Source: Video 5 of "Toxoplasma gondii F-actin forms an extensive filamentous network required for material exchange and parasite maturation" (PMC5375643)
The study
The authors express an actin-binding chromobody (a single-chain camel antibody fused to a fluorescent tag) in the parasite Toxoplasma gondii, which grows inside a parasitophorous vacuole in human foreskin fibroblasts, and use it to study parasite actin in living cells.

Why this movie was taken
It is part of the characterisation of parasites expressing the probe. Live intracellular parasites express Cb-Emerald (chromobody fused to Emerald GFP; shown in grey), which labels filamentous actin; unbound probe also gives diffuse cytosolic signal. One parasite in the vacuole is photobleached (FRAP; the methods give a 405 laser and three pre-bleach images). An arrow appears in later frames, probably marking the bleached parasite, though the caption does not say. Single panel, widefield microscope. The printed clock runs 00:00 to 01:32, read as min:s; with 93 frames this fits the one image per second in the methods (the caption's 5 fps is probably playback speed). Scale bar 5 µm.

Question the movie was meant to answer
How does the chromobody signal behave over time in the bleached parasite and elsewhere in the vacuole, and if it changes, where and how fast?

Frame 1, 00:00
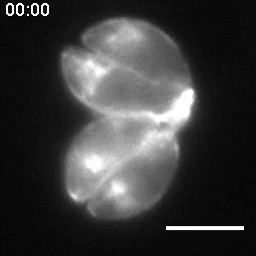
Four *Toxoplasma* parasites, the products of two rounds of division, share this vacuole as two pairs, and all are still intact and unbleached. Their tapered apical ends point away from a common site where their basal ends converge. There Cb-Emerald is so concentrated that it saturates, consistent with an F-actin-rich residual body, the remnant of mother-cell material left after daughters bud. Bright bands run from it between the parasites, although widefield blur cannot separate a filament in the vacuole from signal along the parasite edges.

Each parasite also has a chromobody-rich patch in its apical half, probably ahead of the nucleus near the Golgi and apicoplast, and one has a bright spot at its apical tip. The dimmer signal filling the cell bodies is largely unbound probe, with a faint rim at the periphery. *Toxoplasma* actin is known to form mostly short, unstable filaments, which made it hard to see before probes like this.

Bleaching one parasite will test whether its cytosol is sealed off. Synthesis of new probe should contribute little within 90 seconds, so recovery of a wholly bleached cell, matched by loss from its siblings, would imply a cytoplasmic connection, probably through the basal hub. Recovery confined to part of a cell could instead reflect internal diffusion or probe exchange on filaments.

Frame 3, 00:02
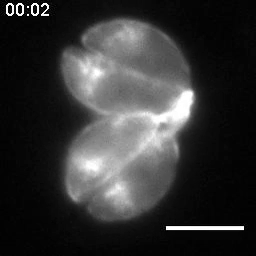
All four parasites remain unbleached, yet their chromobody-labelled actin is already rearranging within two seconds, while the basal hub holds its shape. In the pair whose apical patches were compact, both patches spread into broader, irregular ones, and the bright spot at one apical tip fades. Between these two parasites, the thin straight line breaks into a short rod-like segment after one second, then becomes a broader band. That is what a moving or turning-over filament network near the Golgi and along the cell borders would produce, although a small focus shift could contribute because several features soften together.

The diffuse cytosolic signal barely changes in any parasite, which suggests that unbound probe is near steady state. This gives the FRAP its baseline: second-to-second flicker of the patches is normal here, so exchange between parasites should be judged from the whole-cell cytosolic signal, not from individual bright structures.

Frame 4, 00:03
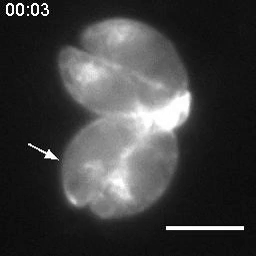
The arrowed parasite has just been bleached, but only partly. After three pre-bleach images it loses about a quarter of its interior signal in one step, while its siblings' interiors stay within about 10% of their earlier level. Its bright apical patch drops to a faint, irregular remnant, yet the loss extends through the cell body too, so local flicker of the patch cannot explain it; unbound probe probably diffused within the cell fast enough to spread a local bleach. A faint glow also rises briefly outside the vacuole, probably an after-effect of the laser. Before the bleach this parasite was the brightest of the four, so its siblings are the reference only as a ratio, not as a target of equal brightness. The spot at its apical tip is bright again, so chromobody there either escaped the laser or has rearranged since.

The actin elsewhere has changed too. The basal hub is broader and fills the dark gap it enclosed, and the sister's apical patch now joins the band running from the hub between the two parasites. All four cells also shift slightly, so the glow, a focus change or an unshown pause for bleaching may exaggerate the remodelling. The wider hub is therefore not evidence that probe is flowing toward the bleached cell.

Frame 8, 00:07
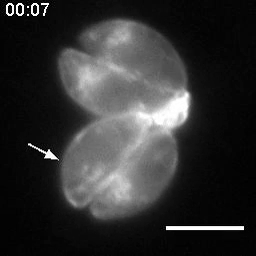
The arrowed parasite shows no recovery in the first four seconds after the bleach. Its cytosol now looks about as bright as its siblings', but it began about 40% brighter than their average, so equal brightness is the deficit itself: relative to them its interior is still roughly 30% below its pre-bleach level. Probe therefore did not refill the cell quickly from the hub. Its apical patch stays faint and breaks into small puncta, while its tip spot fades into the rim. The sister's patch and that of one parasite in the other pair also dim and spread, so patch brightness cannot report exchange.

The filamentous signal keeps reorganising within seconds. Between the lower pair, the kinked band straightens into a continuous line by 00:05, then broadens toward the apical ends. In the other pair, a line briefly reaches the hub, then fades near it, leaving a rod-like segment. Bending, turnover or movement through focus could each produce this. The hub narrows and its dark gap reopens, so its earlier widening was transient.

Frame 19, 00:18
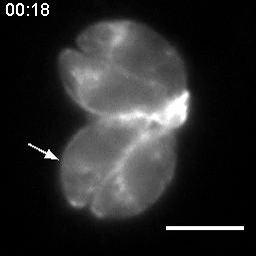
The F-actin of the basal hub is being remodelled outward. From about 00:11 its arm lengthens along the border between the two pairs, and by 00:18 it is a thick, bright, uneven band 1-2 µm longer than before. This builds over several seconds in one direction, unlike the patch flicker. Polymerisation, sliding of existing filaments out of the hub, or a bundle swinging into focus could each produce it, and chromobody signal alone cannot say which.

The cables within the pairs behave differently. In the unarrowed pair, a nearly straight line persists from 00:09 to 00:16, then fades to fragments by 00:18, so it probably disassembled or left focus. In the arrowed pair, the band breaks up apically around 00:12, then becomes a continuous curved line again, while the sister's patch narrows to a strand.

The arrowed parasite's apical patch stays faint. All four cytosols dim gradually, mostly from imaging bleaching. Against that shared decline the arrowed cell's interior remains more than a quarter below its pre-bleach level, so 15 seconds after the bleach no refilling through the hub is visible, although the same hub is visibly active.

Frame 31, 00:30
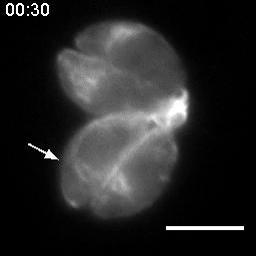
The F-actin arm that had extended from the basal hub has retracted, disassembled or left focus. It thins and dims from about 00:20, and by 00:30 only a smooth, fainter band follows the arrowed parasite's border. The outward growth I described was therefore transient, not lasting extension of the hub. The hub's saturated core also shrinks, but the cable between the arrowed pair remains connected to it, fading apically around 00:22-00:24 and sharpening again by 00:30.

In the arrowed parasite, chromobody signal gathers around a darker oval, with an arc crossing its apical side from about 00:24. The oval is probably the nucleus, with actin or probe-rich cytoplasm around it, though a focus change could also reveal it. The sister's patch condenses, spreads, then forks beside the cable, while one patch in the other pair broadens into a mesh.

This redistribution is not FRAP recovery: the arrowed cytosol shows no clear whole-cell gain relative to its siblings.

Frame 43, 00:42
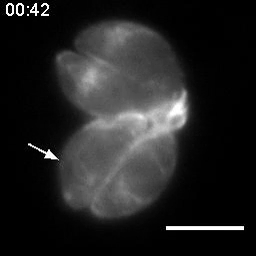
The F-actin cable between the arrowed parasite and its sister remains anchored in the basal hub while its far end becomes traceable about 1-2 µm further apically, reaching the cleft between the two cells by 00:42. Growth, sliding or the border turning into focus would all fit, since by then the cable is fainter and curves along the sister's outline. Between the pairs, the smooth band buckles into a wavy one with a bright arc near the hub, mostly after 00:40, as if a flexible bundle or the parasite border had bent.

In the other pair, the straight line returns along the same path at 00:32-00:34, then fragments and is largely gone by 00:42. Such quick reappearance weakens my suggestion of disassembly and favours a persistent structure drifting through focus.

The arrowed parasite's perinuclear arc fades, while its sister now shows chromobody signal around a dark oval, probably its nucleus. Relative to its siblings, the arrowed parasite's interior is still roughly a quarter below its pre-bleach level about 40 seconds after the bleach. Bands along its border add signal locally, but the cell as a whole has not refilled.

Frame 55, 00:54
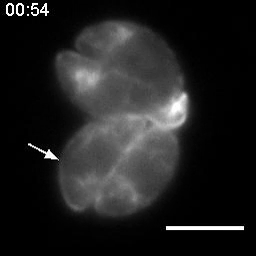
The F-actin between the basal hub and the arrowed pair is thinning. The broad bridge becomes a narrow strand, and the hub is left as a compact core with a cup-shaped rim. The wavy band between the pairs flattens and fades from about 00:48. Disassembly, filaments drawing back into the hub or tilting out of focus would all fit; a small dark gap beside the junction stays visible, so focus loss is not uniform.

The cable between the arrowed parasite and its sister straightens by 00:46, as if slack were taken up, then fades apically by 00:54. In the sister, the apical patch opens into an arch by 00:52. This is probably existing filaments or probe-rich cytoplasm redistributing around an organelle, since a daughter bud would not form within seconds.

The other pair's line returns along its old path around 00:48-00:52, again favouring a persistent structure or border. The arrowed cytosol still shows no selective recovery.

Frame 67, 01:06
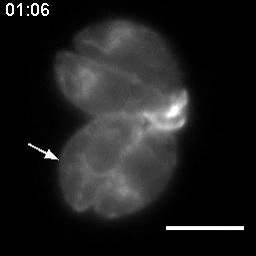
The F-actin cable between the arrowed parasite and its sister loses its straight form while staying attached near the basal hub. It runs taut almost to their apical cleft at 00:56-00:58, thickens close to the hub by 01:02-01:04, then is short, jagged and faint apically by 01:06. Filaments sliding or collapsing toward the hub would explain this order, as would disassembly at the far end or the border tilting out of focus. The small dark gap where cable, hub and inter-pair band meet persists, so this junction is more stable than the strands leaving it.

Chromobody signal again outlines the arrowed parasite's dark oval, and by 01:06 an arc along its apical side merges with the sister's patch, whose arch has become a mesh. Overlap in widefield cannot establish a connection. In the other pair, the line now follows the edge of the deepened apical cleft, favouring a parasite border. The brighter patch there dims and spreads, but the arrowed cytosol still shows no selective gain.

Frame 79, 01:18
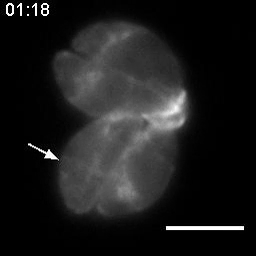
The basal hub's F-actin spreads from a compact core into two or three streaks fanning toward the junction with the parasites. The saturated core holds until about 01:10, then dims and elongates by 01:18 as the space between core and cup-shaped rim fills. Bundles loosening or sliding apart would explain this, as would the hub tilting; imaging bleaching may add to the dimming. The band between the pairs brightens just beyond the persistent dark gap from 01:16, but this cannot be traced to material leaving the hub.

The cable between the arrowed parasite and its sister is straight again by 01:08-01:10, reaching almost to their cleft, then blurs and sharpens once more. Recovery within two seconds weakens my collapse or disassembly reading at 01:06 and favours flexing or focus drift.

In the other pair, one apical patch draws out into a strand bordering a large dark region, probably its nucleus. The arrowed parasite loses its perinuclear outline, and its cytosol still shows no selective recovery.

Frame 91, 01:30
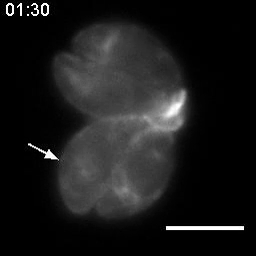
The basal hub's F-actin draws back together: the streaks that had fanned toward the parasites resolve by about 01:24 into a bright compact core and a separate cup-shaped rim. The spreading at 01:18 was therefore reversible, which suits flexing bundles or tilt better than loss of filaments. The core's renewed brightness also argues against imaging bleaching as the main cause of its dimming.

The cable between the arrowed parasite and its sister runs as a smooth curve at 01:20 and nearly straight to their cleft by 01:26. A gap then opens midway, leaving a short stub near the hub by 01:28-01:30. Severing, disassembly or part of the border leaving focus could explain this. The inter-pair band thins to a fine line along the arrowed parasite's edge.

One patch in the other pair condenses into a short rod, while the sister's becomes a small loop. The arrowed parasite regains a faint apical patch from about 01:22, but its interior is still about a fifth to a quarter below its pre-bleach level relative to its siblings, so this looks like internal redistribution. The slight rise since about 01:05 is no larger than the differences among the unbleached cells, so it cannot be taken as refilling.

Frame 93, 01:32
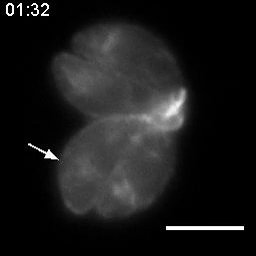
The F-actin stub between the arrowed parasite and its sister loses its visible link to the basal hub. The link fades at 01:31, leaving an isolated spot about 1 µm away at 01:32, so this attachment is less permanent than it had seemed. Severing or disassembly would fit. However, the sister's dark oval also loses contrast, so a focus shift may hide the link, and a faint line still marks the border toward the apical cleft. The sister's loop collapses into a compact patch, while the arrowed parasite's patch becomes more diffuse. The hub core dims slightly but persists.

Over the whole movie, chromobody-labelled structures rearrange within one or two seconds around a lasting basal hub, partly through real movement and partly through focus. The arrowed parasite ends looking similar to its siblings, but it started brighter: relative to them its interior fell by about a quarter at the bleach and stays about a fifth to a quarter low at the end. No clear refilling is visible in about 90 seconds. That argues against fast, complete exchange of this probe with the siblings here, but slow or slight exchange would be hidden by their own uneven fading.

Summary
Four *Toxoplasma* parasites, the products of two rounds of division, stay joined basally around an F-actin-rich hub, probably the residual body. Chromobody-labelled strands run from the hub along the borders between parasites, and actin-rich patches sit in the apical halves, probably near the Golgi and nucleus; other work also finds F-actin in these two places (PMC6372287). A diffuse pool of mostly unbound probe fills each cytosol.

The arrowed parasite is partly bleached just before 00:03. It loses about a quarter of its interior signal, including most of its bright patch, and does not clearly regain it.

The other patches change shape within one or two seconds. The hub sends out an arm from about 00:11 to 00:18, which is gone by 00:30. The cable between the arrowed pair repeatedly bends, straightens and fades, and leaves only an isolated spot near the hub at 01:32. The hub core shrinks, spreads at 01:18 and compacts again by 01:24. Polymerisation, sliding and tilting cannot be told apart here. The vacuole as a whole fades smoothly to a little over half its starting signal, mostly from imaging bleaching.

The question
The arrowed parasite shows no clear recovery in this movie. It began about 40% brighter than its siblings' average, so its later similarity to them is the bleach deficit, not recovery. Relative to them, its interior drops to roughly 0.7-0.75 of its pre-bleach level at 00:03, is about 0.7 at 00:07, stays near 0.7-0.75 for a minute, and is about 0.75-0.8 at the end. That late rise is within the differences among unbleached cells, which drift apart by 10-30%. The loss already extends through the cell body at 00:03, so fast diffusion inside the cell probably spread it.

Elsewhere, filaments rearrange within seconds while the hub persists, but no sibling loss can be matched to a gain in the arrowed cell. Complete exchange within about a minute is therefore not seen; slow or slight exchange cannot be excluded. Frames 00:02, 00:03, 00:07 and 01:32 show this best.

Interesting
1. The arrowed parasite does not visibly refill although an F-actin hub still joins the group basally. In other work, soluble GFP refilled a bleached parasite in about a minute while its neighbours dimmed, and this failed without myosin I or J (PMC5477499) and was impaired without formin 3 (PMC6372287). Here probe binding to actin may slow its spread, the connection may be narrow or damaged by the laser, or the shallow bleach may hide exchange. Confidence in the persistent deficit is fairly high, in the cause low. A deeper bleach with a soluble second-colour protein in the same cells, plus mock-irradiated vacuoles, would test this.

2. The hub outlasts the strands leaving it, and its core recompacts after spreading. A stable, possibly crosslinked core may anchor flexible bundles. I am moderately sure that it persists, but unsure why. Fast three-dimensional imaging would remove the focus ambiguity, and cytochalasin D or conditional loss of actin or formins would test how it is maintained.

3. Chromobody arcs appear around dark ovals in the arrowed parasite (about 00:24 and 01:06) and its sister (00:42). Actin may transiently surround the nucleus, or cytoplasm may simply outline it. Confidence is low. A nuclear marker, a cytosolic fluorescent protein imaged alongside and actin depolymerisation would separate these.

